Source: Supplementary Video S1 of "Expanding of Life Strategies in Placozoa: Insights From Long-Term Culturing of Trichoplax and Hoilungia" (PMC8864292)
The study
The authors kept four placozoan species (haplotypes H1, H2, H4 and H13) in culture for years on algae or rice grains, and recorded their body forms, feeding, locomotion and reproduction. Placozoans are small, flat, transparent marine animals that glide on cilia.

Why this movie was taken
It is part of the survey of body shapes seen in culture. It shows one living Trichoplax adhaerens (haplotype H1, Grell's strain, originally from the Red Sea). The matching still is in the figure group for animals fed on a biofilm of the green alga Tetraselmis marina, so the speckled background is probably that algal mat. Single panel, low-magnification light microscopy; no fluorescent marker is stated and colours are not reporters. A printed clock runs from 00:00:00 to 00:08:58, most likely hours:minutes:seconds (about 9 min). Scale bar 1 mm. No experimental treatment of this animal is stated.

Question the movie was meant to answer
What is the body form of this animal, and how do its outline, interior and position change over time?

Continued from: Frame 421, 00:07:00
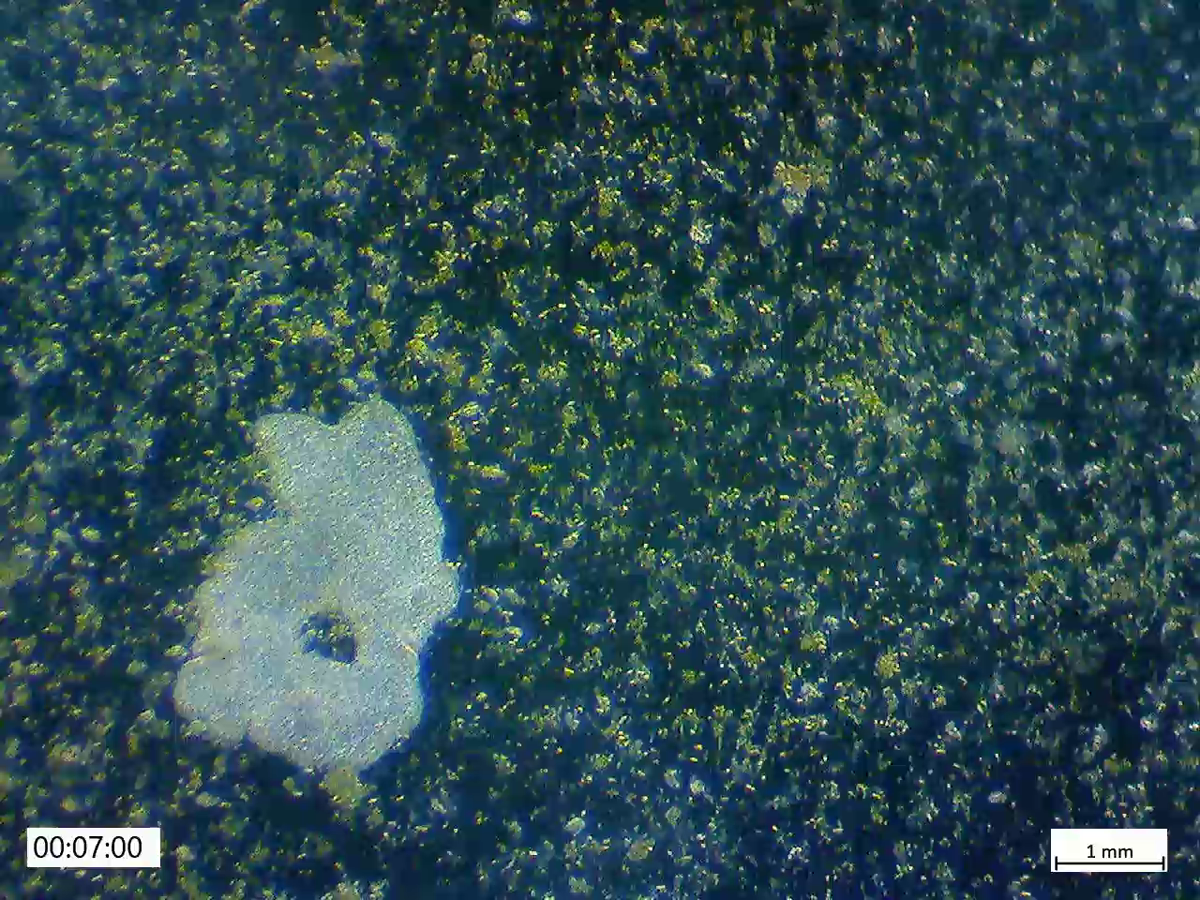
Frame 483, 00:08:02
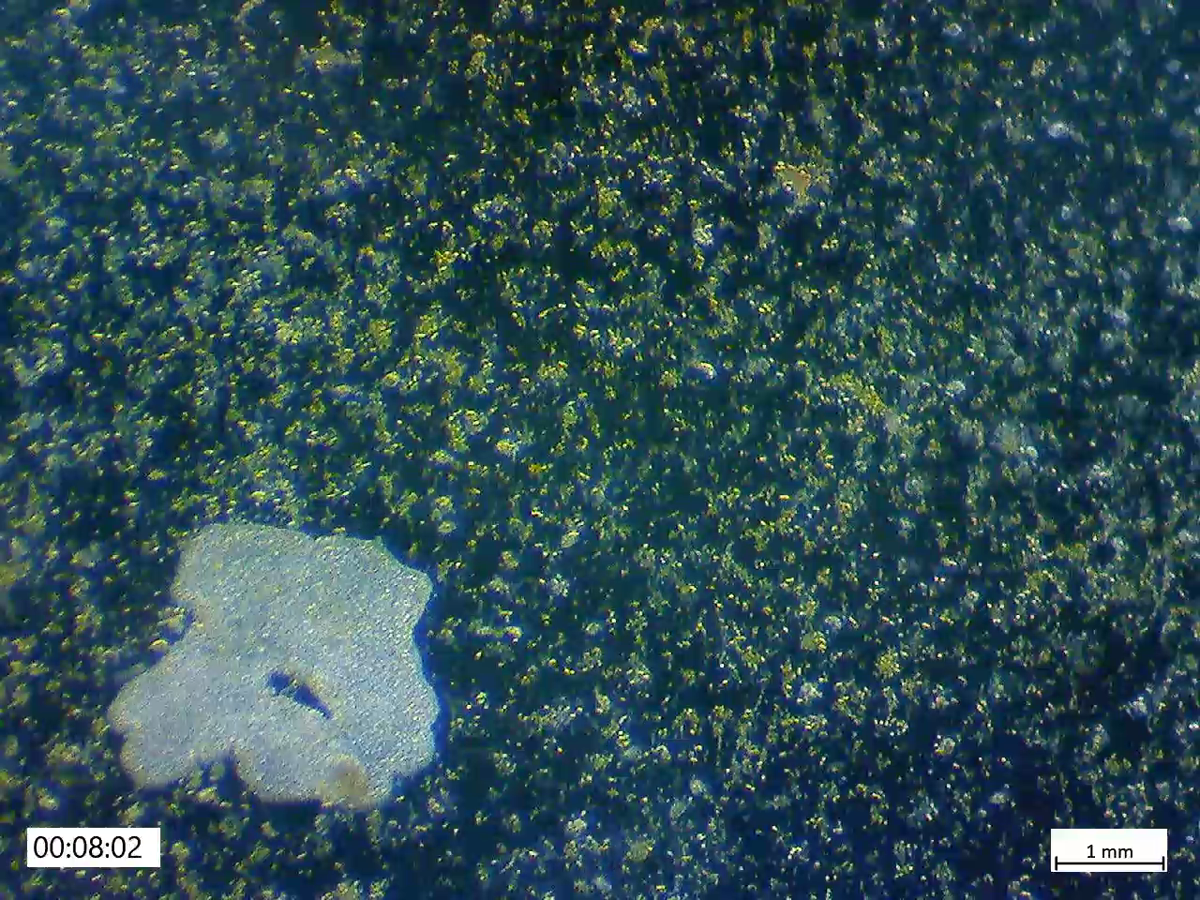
The ring resumes gliding toward the clump and shortens as it goes. Its centre moves about 0.75 mm in 62 s (roughly 12 µm/s), because the far end withdraws about 1.1 mm (roughly 18 µm/s) while the clump-side margin creeps forward only about 0.3 mm. The body changes from 3.5 by 2.6 mm to about 2.6 by 3.0 mm with little apparent loss of area, so tissue is redistributed sideways, probably by uneven ciliary gliding with possible contraction. The two-lobed notch at the far end smooths by 00:07:21, so those sectors were not lastingly diverging.

The clump stays in place and shows through the tissue, so the animal has probably glided over it. It was therefore not a firm barrier. The slow front is not a feeding pause: when *Trichoplax* stops to lyse algae, ciliary beating and outline changes cease across the whole animal [PMC4558020], whereas here the body keeps moving and reshaping.

Shortening squeezes the opening to a slit of about 0.65 by 0.2 mm by 00:07:31; it persists. A flank crease fades by 00:07:52, while a bay deepens between the clump-covering lobe and a spreading side lobe, without reaching the opening.

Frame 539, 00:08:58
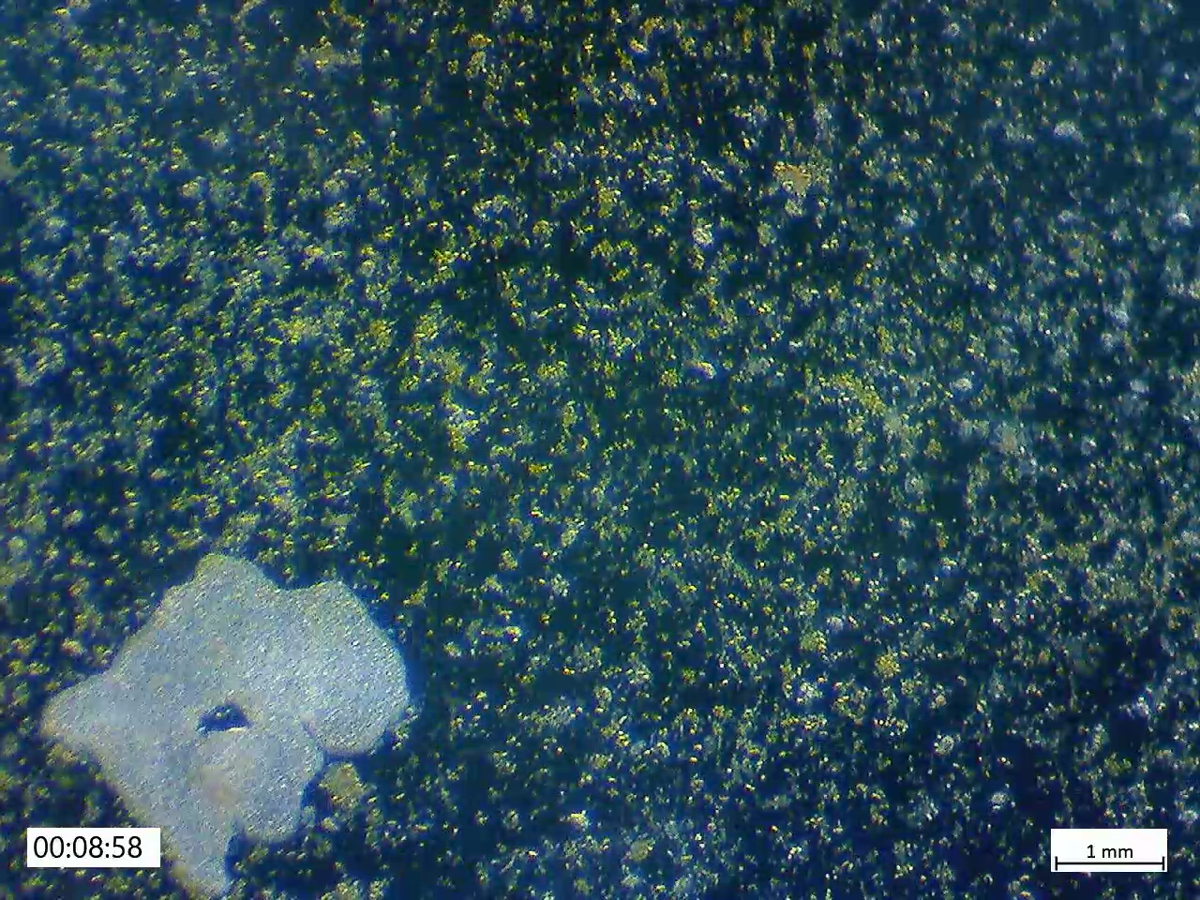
The ring first spreads in opposing directions, then one direction wins. From 00:08:02 to about 00:08:30, side lobes on both flanks extend while the far end draws in slightly. The flank nearest the clump then withdraws about 0.45 mm in 19 s, while on the other side two tapered lobes push out, by about 0.6 and 1.2 mm over the interval, the longer one in the direction of travel. The centre shifts roughly 0.6 mm overall (about 11 µm/s), so one direction of ciliary drive probably came to dominate, with contraction possibly helping.

By 00:08:39 the tissue has slid off the clump, which looks unchanged, and the animal never stopped over it, so feeding there remains unsupported. One flank bay smooths out, while a new cleft creases in between two crowded lobes, stopping about 0.5 mm from the opening.

The slit shortens and rounds to about 0.45 by 0.25 mm. It encloses roughly 0.09 mm², about a quarter of its area at the start, and it has stayed below about 0.22 mm² since 00:05:00. Slow closing or sustained compression could explain this; cut *Trichoplax* edges take about an hour to fuse [PMC8639732], so nine minutes cannot decide. The animal ends as it began, a single ring that has neither sealed nor split.

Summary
This *Trichoplax* is a flat sheet pierced by one opening, and it behaves as loosely coordinated sectors rather than one rigid body. From other work, cilia on the lower epithelium drive gliding and epithelial cells can contract; neither is resolved here. Until 00:01:08 the sectors mostly shear the ring while its centre drifts at about 6 µm/s. It then glides at roughly 7–15 µm/s with its margin constantly remodelled, and its leading tissue surges to about 33 µm/s before 00:03:52. Its advance stalls beside a clump at 00:04:44; the clump end then withdraws from about 00:05:07 and the opposite end surges away until about 00:05:52. The ring returns to the clump by 00:06:26, covers it around 00:08:02 and slides off it by 00:08:39. Net displacement is about 4.2 mm in nine minutes along a path of nearly 6 mm, about 11 µm/s on average, within the 10–20 µm/s reported for gliding without food [PMC6737977]. The body never stops as a whole, so no feeding pause is seen even on the mat.

Clefts form and fade where lobes crowd together, without breaching the ring. The opening narrows, rounds and turns with nearby tissue, so local compression and stretch probably set much of its shape. Tissue area stays within about 7% of its mean, with a small dip around the reversal, so reshaping is mostly redistribution of tissue.

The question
The body form is a lobed, ring-shaped sheet, about 2.7 by 3.3 mm at 00:00:00. The movie answers the question clearly for outline and position. The margin changes from compact (00:00:00) to deeply bayed (00:02:04), elongated (00:04:44), notched (00:07:00) and multi-lobed (00:08:58, when one lobe reaches the edge of the view), while the animal crosses the mat. The answer is partial for the interior: the opening persists throughout, its area falling from about 0.38 to 0.09 mm², and mat visible inside it suggests a full-thickness hole, but cells and layers are unresolved. How the ring arose, and whether it would later close or open, is not answered.

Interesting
1. The opening persists through repeated squeezing. At 00:01:27 it is squeezed to about 0.05 mm² yet recovers to nearly 0.4 mm²; after about 00:05:00 it never exceeds about 0.22 mm². The rim may be a stable, sealed edge, or it may be closing slowly, as cut edges do over about an hour [PMC8639732]. I am confident of persistence and of the smaller size, but unsure of closure. Following rings for hours, with the rim stained for epithelial junctions and actin, would separate these.

2. Deep clefts nearly reach the opening, then smooth away (00:03:52 to about 00:04:09; 00:06:26 to 00:07:00). Apposed or folded lobes could slide apart without fusing; edge invaginations in other *Trichoplax* are folds [PMC4558020]. I am fairly confident they are reversible, but not of their structure. Optical sections through membrane-labelled live animals would distinguish folds, overlaps and tears.

3. Sectors move in different directions before one dominates (00:01:08; 00:08:02 to 00:08:58). Size alone may explain this, since larger *Trichoplax* show less collective order in their movement [PMC10089153]. The hole might weaken mechanical or peptide coordination further, which is speculative. Comparing tissue velocity and ciliary beat direction in rings, size-matched discs and discs with a cut hole would test it.

